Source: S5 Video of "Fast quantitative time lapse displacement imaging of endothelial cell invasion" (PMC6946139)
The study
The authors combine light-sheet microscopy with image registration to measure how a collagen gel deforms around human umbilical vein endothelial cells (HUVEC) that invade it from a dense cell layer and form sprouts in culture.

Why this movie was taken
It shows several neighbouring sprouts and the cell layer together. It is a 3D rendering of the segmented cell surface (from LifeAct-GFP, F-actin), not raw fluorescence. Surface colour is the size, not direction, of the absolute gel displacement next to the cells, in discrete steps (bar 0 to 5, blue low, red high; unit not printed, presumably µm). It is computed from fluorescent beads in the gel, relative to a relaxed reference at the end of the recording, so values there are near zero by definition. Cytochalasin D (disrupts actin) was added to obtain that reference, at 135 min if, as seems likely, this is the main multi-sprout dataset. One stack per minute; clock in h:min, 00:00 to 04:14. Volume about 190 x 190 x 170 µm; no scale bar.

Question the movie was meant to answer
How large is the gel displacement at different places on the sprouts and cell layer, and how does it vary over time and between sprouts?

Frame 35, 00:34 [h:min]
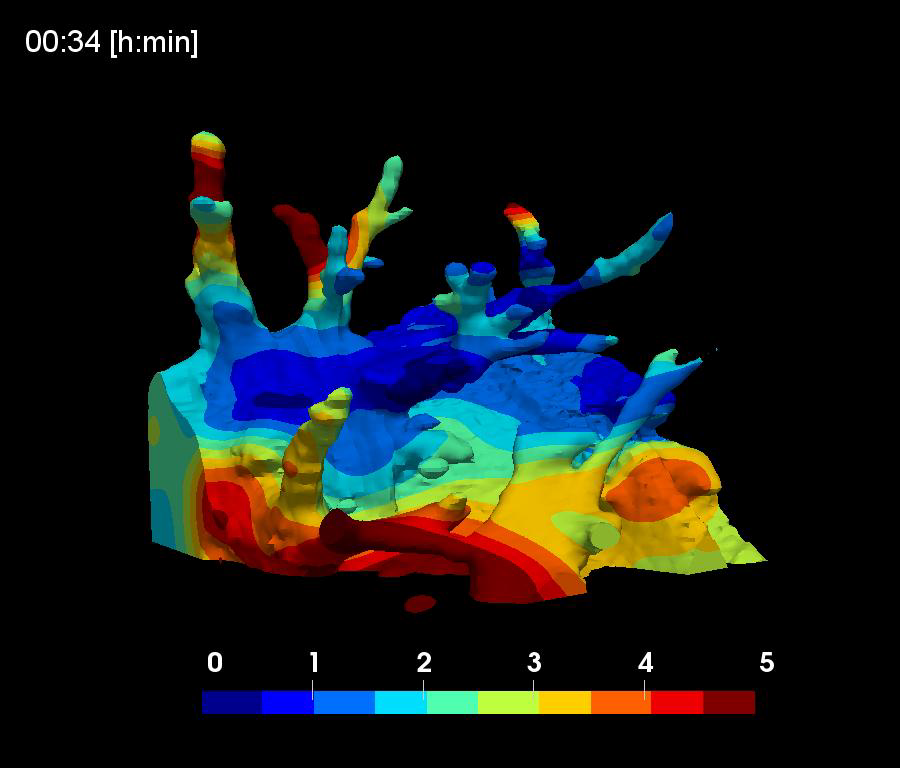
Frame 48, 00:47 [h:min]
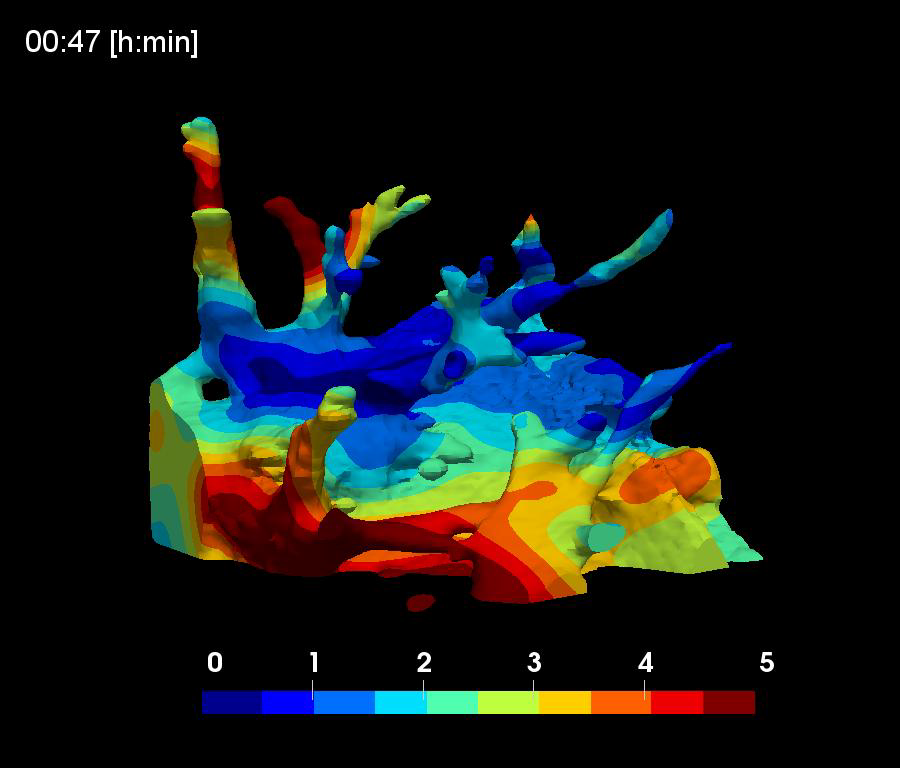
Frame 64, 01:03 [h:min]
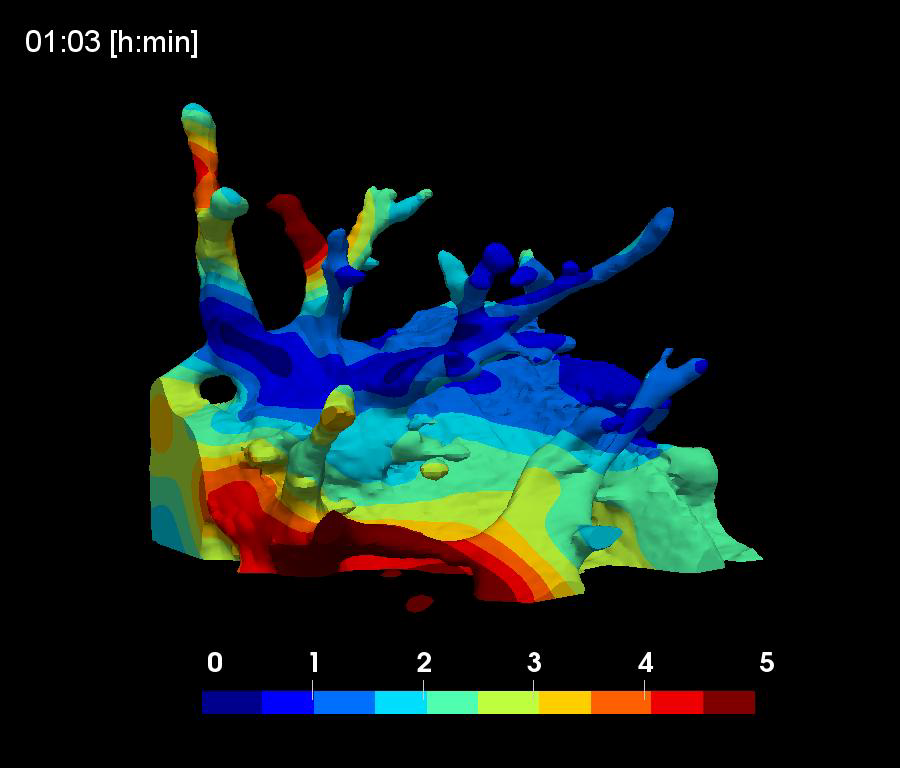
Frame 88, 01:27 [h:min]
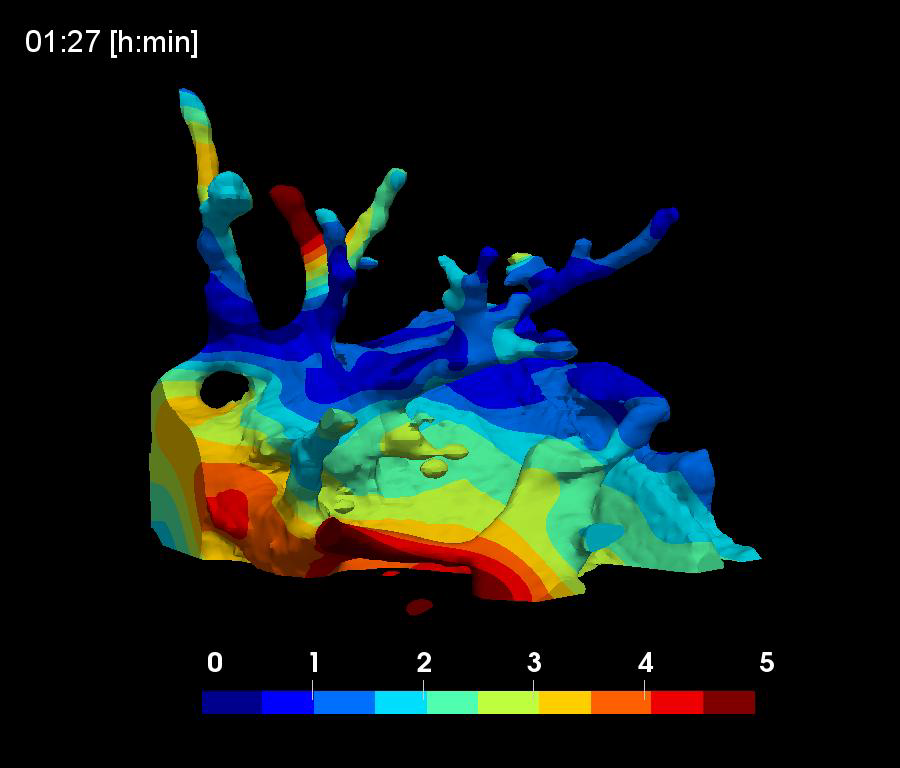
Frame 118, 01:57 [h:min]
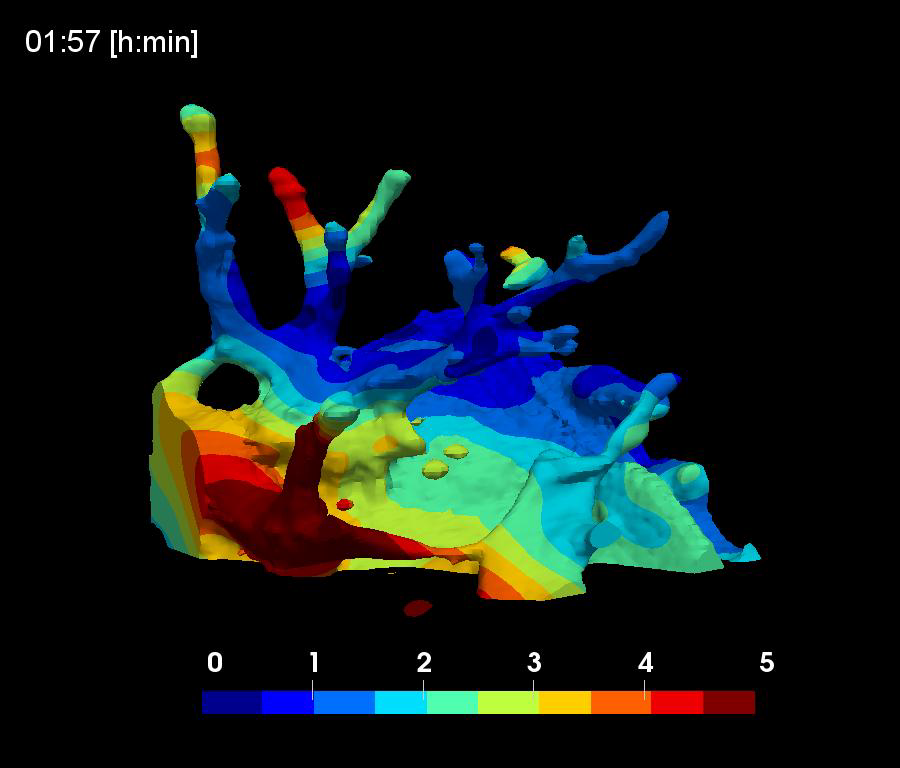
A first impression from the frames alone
Load climbs the near sprout from its base and leaves from the shaft or tip first, with the base releasing last. Seen: in both loading phases the base is high before the shaft. The base and adjoining layer exceed 4 by 00:21-00:34 before the shaft jumps at 00:36. At 01:41 the base is 3.5-4.5 while the shaft is still 2.5-3, and the shaft exceeds 4 by 01:48. Release runs the other way: the shaft falls at 00:47-00:50 while the base stays above 4.5, and at 02:03-02:14 the tip falls first, then the upper shaft. Inference: the pull may originate in cells at the base or in the layer and be passed into the sprout, while adhesions fail from the free end. That differs from a picture in which the tip cell is the main engine. The notes describe the cycles and the second release order, but not this shared base-first, base-last pattern.

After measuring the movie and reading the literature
Sprout base-first loading reflects a standing offset
In one blood-vessel sprout the gel around the base seems to be displaced first and released last, but mostly because the base starts higher and the colour scale stops at 5; the changes themselves happen along the sprout at nearly the same time.

First, what could not be tested: vectors and strain along the sprout axis are not available from these renderings, so force origin and adhesion failure are untested. What follows concerns one sprout and four events.

The first reader proposed that force enters the near sprout through its base, climbs the shaft, and leaves from the free end, with the base last. The colours do give that impression, but they show displacement size, not force or arrival time.

The base is already displaced more than the shaft before both rises: 3.75 against about 3.0 at frames 28-33, and 3.75 against 1.75 at frames 92-96. A fixed threshold is therefore reached first at the base on the way up and last on the way down, even if the whole sprout changes at once. The paper describes such an offset: the cell layer produces large displacements at sprout bases, directed toward the tip.

The incremental movie of the same recording shows change itself. There the best lag between base and mid/upper shaft is zero minutes in 4 of 4 events, although the five-minute increment smooths it. Gains above each point's own level agree in part: one unit appears at frame 36 almost everywhere in the first rise; in the second, half a unit appears in the shaft at 97-98 and at the lowest points at 101-106.

"Base last" depends heavily on the cap at 5. When the shaft drops at frames 47-48, the base stays dark red in this movie, but the incremental movie shows it falling by roughly 2 in those minutes, and the full-field movie, scaled to 6, shows its arrows losing dark red. After cytochalasin D the base leaves the top bin before the shaft.

Some measurements lean the other way. A half-unit gain in the first rise comes one to two minutes earlier at the base than at the mid-shaft; in the first fall the base trails the lower shaft by a minute; in the second fall the upper shaft loses one unit 3-11 minutes before the base. So an end-first second release is seen, but not a shared base-first, base-last pattern.

Whole-field breaks at steps 15-16 and 135-136 disturb the start of the first rise and cut off the second release, and the registration grid of about 18 µm leaves few independent points.

The episodes are real and published: this is sprout (viii), with its peaks near 40 and 50 min plotted. Axial order is not published, and these data do not support the one proposed. The only independent sprout viewed, in S9, shows first change beside the mid-shaft, by eye. Stalk cells were already reported to pull on the matrix.

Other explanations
1. True base-to-shaft transmission of pull (first reader): predicts base change ahead of shaft in both rises. At most 1 of 2: rise 1 shows a 1-2 min base lead for a small gain only, and zero lag overall; rise 2 goes the other way (base gain of 0.5 at f101-106, shaft f97-98). Likelihood 0.08.

2. A mid-shaft pulse that spreads to both ends. For: small-gain order in rise 2 and both-ends-first order in fall 2; S9 by eye. Against: zero lag in S6 in both rises; rise 1 small gain is not shaft first; a larger shaft amplitude crosses a fixed gain sooner without travel. Likelihood 0.08.

3. Release from the free end, adhesions failing there. For: fall 2 upper shaft first. Against: fall 1 lag of mid/upper shaft and base is zero; in fall 2 the lowest point leaves the top bin only 1 min after the upper end; under CytoD the base leaves the top bin before the shaft. An end-first drop in one event is possible (0.3); adhesion failure is untested.

4. Rigid shift or registration jump. For: breaks at 15-16 and 135-136, drift chained over consecutive frames. Against: the f36 and f48 changes of about 2 are local and opposite in direction. Contributes; 0.1 as main cause.

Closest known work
Nearest: PMC6946139 (opened): same recording, same episodes, plus the base displacement; one rms value per sprout, no axial order. What is left beyond it is only this negative timing check on one sprout.

PMC4763258, Du et al. 2016 (opened, selected passages): 3D bead movement around sprouts; tip cells pull, release and push, and stalk cells also pull, less strongly. Same: not only the tip acts on the matrix. Differs: no base-first/base-last order in the passages read.

PMC8044977 (opened, selected passages): stalk cell-matrix interaction and sprout diameter; no loading order in those passages.

PMC7345655 (opened, selected passages): gel displacement around sprouting HUVEC, branches alternately contracting and extending; no axial timing in those passages.

PMC6110746 (abstract opening in search only): followers pull on future leaders in epithelial sheets; different system.

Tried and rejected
My own earlier wording that the shaft leads: narrowed, because it holds in 1 of 2 rises by bin crossing and the lag test gives zero. First colour binning confused shaded red with dark red at the base (false jump at f101); replaced by per-pixel shading calibration. Neighbouring sprouts (i) and (ii) were sampled with fixed axes, but they move off the line, so nothing is claimed. S6 arrow colours were decoded by hue without the darkest ends, and arrow bodies spread beyond their anchor points, so values are approximate. The 75th-percentile S6 signal gave broad, weakly correlated peaks in rise 2 and fall 2 (r about 0.6), so the area-weighted one is preferred. Two more searches found no report of this order.

